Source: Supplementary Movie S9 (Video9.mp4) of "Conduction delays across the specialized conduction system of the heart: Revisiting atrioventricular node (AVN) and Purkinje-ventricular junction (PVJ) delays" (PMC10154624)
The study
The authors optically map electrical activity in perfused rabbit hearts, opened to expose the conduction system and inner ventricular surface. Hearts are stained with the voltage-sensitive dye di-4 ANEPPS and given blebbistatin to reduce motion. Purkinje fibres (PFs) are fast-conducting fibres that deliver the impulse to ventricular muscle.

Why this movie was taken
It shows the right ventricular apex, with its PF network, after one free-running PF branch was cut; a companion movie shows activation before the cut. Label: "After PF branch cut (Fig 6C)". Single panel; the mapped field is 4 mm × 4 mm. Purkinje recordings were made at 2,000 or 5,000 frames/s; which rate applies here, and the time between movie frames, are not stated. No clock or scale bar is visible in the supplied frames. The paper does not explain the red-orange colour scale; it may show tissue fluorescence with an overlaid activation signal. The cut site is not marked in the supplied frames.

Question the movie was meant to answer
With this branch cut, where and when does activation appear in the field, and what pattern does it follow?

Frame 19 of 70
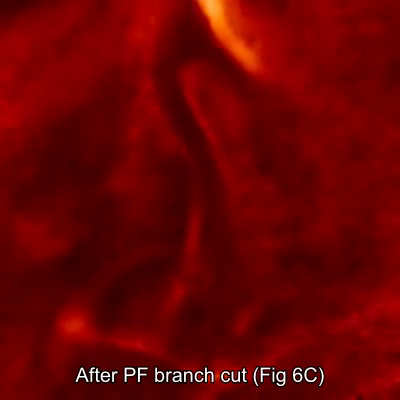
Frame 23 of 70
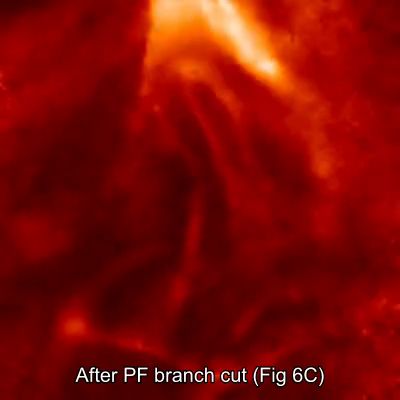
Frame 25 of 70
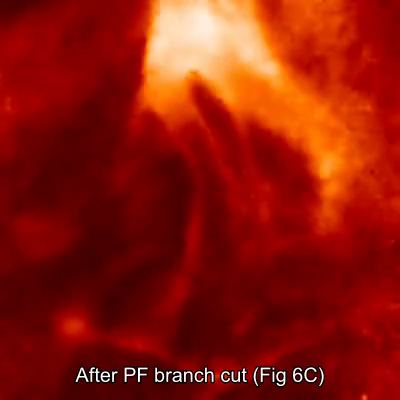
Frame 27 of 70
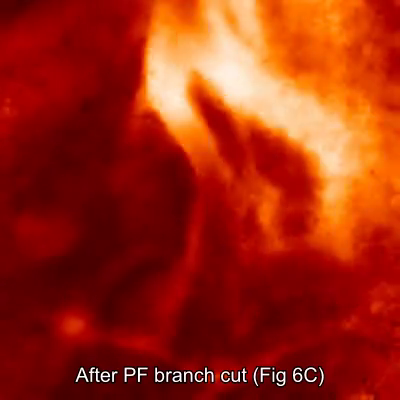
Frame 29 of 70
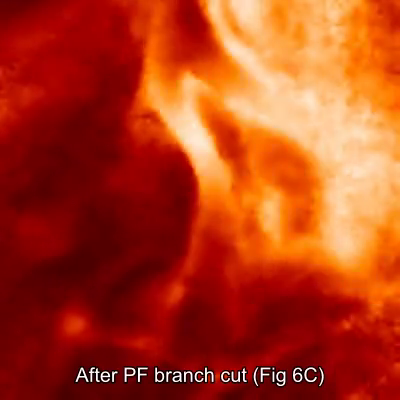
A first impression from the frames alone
Two separated rises at the first-activated ridge. Seen: the ridge fires first, its inner end dips after about frame 24, then rises again near 30 as the far wall beside it fires. Established knowledge: a Purkinje strand over muscle can give a double optical upstroke with a junctional delay between. Inference: the ridge may let strand-to-muscle delay be read optically at one place after the cut. Scattered light from the bright cleft and wall is the main alternative.

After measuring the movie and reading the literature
First-firing heart ridge blends successive upstrokes
In one movie of one cut heart, the strip of tissue that lights up first shows a faint second rise over a small part of its area, most simply read as light from an early strand blended with later-firing neighbours, a kind of double upstroke the same paper already describes elsewhere.

After one free-running Purkinje branch is cut, activation enters this right-ventricular field from the top, first along a narrow ridge. The first reader saw the ridge brighten, dip and brighten again, and suggested a strand-to-muscle delay read at one place. Decisive tests are missing: there is no pre-cut trace, raw fluorescence or microelectrode record, so depth, sideways light and the role of the cut remain untested.

The doublet is real but small. On the inner strip, peaks at frames 23-24 and 29-30 flank a dip of 6-9 levels, against noise below 2; only 13% of the ridge box has two maxima. The middle of the ridge shows a plateau or shoulder. Deeper doublets lie at the ridge's lower outer side and at the opposite edge of the 'cleft'.

That 'cleft' is most likely the cable itself: Fig 6A shows a grey branching cable around dark holes. Near-uniform peak brightness and resting brightness that follows pulse width (0.77 at the ridge) suggest that each pixel was scaled separately, so brightness cannot serve as a scatter estimate (inference).

Using the cable's pulse as template, one pulse is best at 0 of 78 ridge sites, two at 18 and three at 60. Three pulses at about frames 20, 25 and 31, matching an early strand, the cable and the wall, appear at 11 of 78, all on the inner strip (times also). The early pulse is absent from the cable core and wall. Much of the remaining ridge has a pulse near 23-24 and another near 28-31, closer to the reader's own account. Against specificity, 8 of 9 wall sites also prefer three pulses, 2 of them at matching times, and smoothing makes the statistic generous.

The best reading is optical mixing of sources firing in sequence. Whether the late source lies beneath the ridge or beside it is unresolved. Its share is about 0.28 on the strip and nil in the cable 0.25-0.3 mm away, favouring muscle beneath; but it climbs steadily towards the wall and shares the wall's timing, favouring sideways spread.

The paper itself reports this kind of signal: Fig 4 plots double upstrokes over Purkinje tissue and measures delays of 2-13 ms. It shows none for this field; Fig 6C assigns one time per pixel. Video2 has broad, multi-peaked pulses along a fibre; Video4 duplicates this movie. What is left is one more example in one heart and one beat, and a caution against taking a two-peak gap as a junction delay.

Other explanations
1. Strand over muscle, late pulse from directly beneath (about 40%; a form of mixing). For: late share about 0.28 on the strip, 0.00 at x 182-190 in the cable 0.25-0.3 mm away; Methods say pixels sum deeper cells. Against: late share climbs towards the wall (0.28, about 0.4, up to 0.7) and its timing is the wall's.
2. Sideways spread or defocus from wall and cable (about 45%; also mixing). For: shared timing; at the left cable edge the later share falls 0.64 to 0.22 over 16 px and stays near 0.2 further in. Against: nearly no 28-32 component in the cable next to the ridge. Rivals 1 and 2 cannot be separated here.
3. A single slow or stretched upstroke, or smoothing: one pulse with stretch up to 1.6 wins at 0 of 78 sites; about 5%.
4. Noise, compression or colour wrap (under 5%): dip about 4 times noise, ramp monotonic.
5. Residual motion (about 5%): not tested.
6. Effect of the cut (under 10%): not testable; Fig 6B already has an early bright spot in this network, fields not pixel-aligned.

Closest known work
Nearest: PMC10154624, the source (opened). Same method and same signal: double upstrokes over Purkinje tissue read as junction delay (Fig 4). Left as new: only that a shallow doublet also occurs at the Fig 6 ridge after the cut, and that its inner strip may hold three times.
PMC6010581 (opened by keyword): sheep wedges with free-running fibres, single maximum derivative, upstroke shape used to tell surface from intramural origin; passages shown contain no doublet at a fibre.
PMC9901579 (opened by keyword): tests optical upstrokes for multiple activation components; general method.
PMC6798176, PMC4400155, PMC4164003 (not opened, abstracts in search results): upstrokes distorted by volume averaging and scatter.

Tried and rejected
Video4 as pre-cut control: pixel-identical copy. Two peaks with prominence over 25 in raw brightness: misses the inner ridge. Gaussian pulses: poor fits (rms 17-43 levels on the ridge), width estimated from one pixel; replaced by the measured cable template, which itself contains a small late tail. Generalising the three-pulse result from hand-picked sites to the whole ridge: rejected by the grid count, 11 of 78. Blending as a cause of the late peak's timing: no shift in simulation, with a sharper pulse than the data show. Folder other5 was visible on disk and not used; Video1, 3 and 5 not opened.

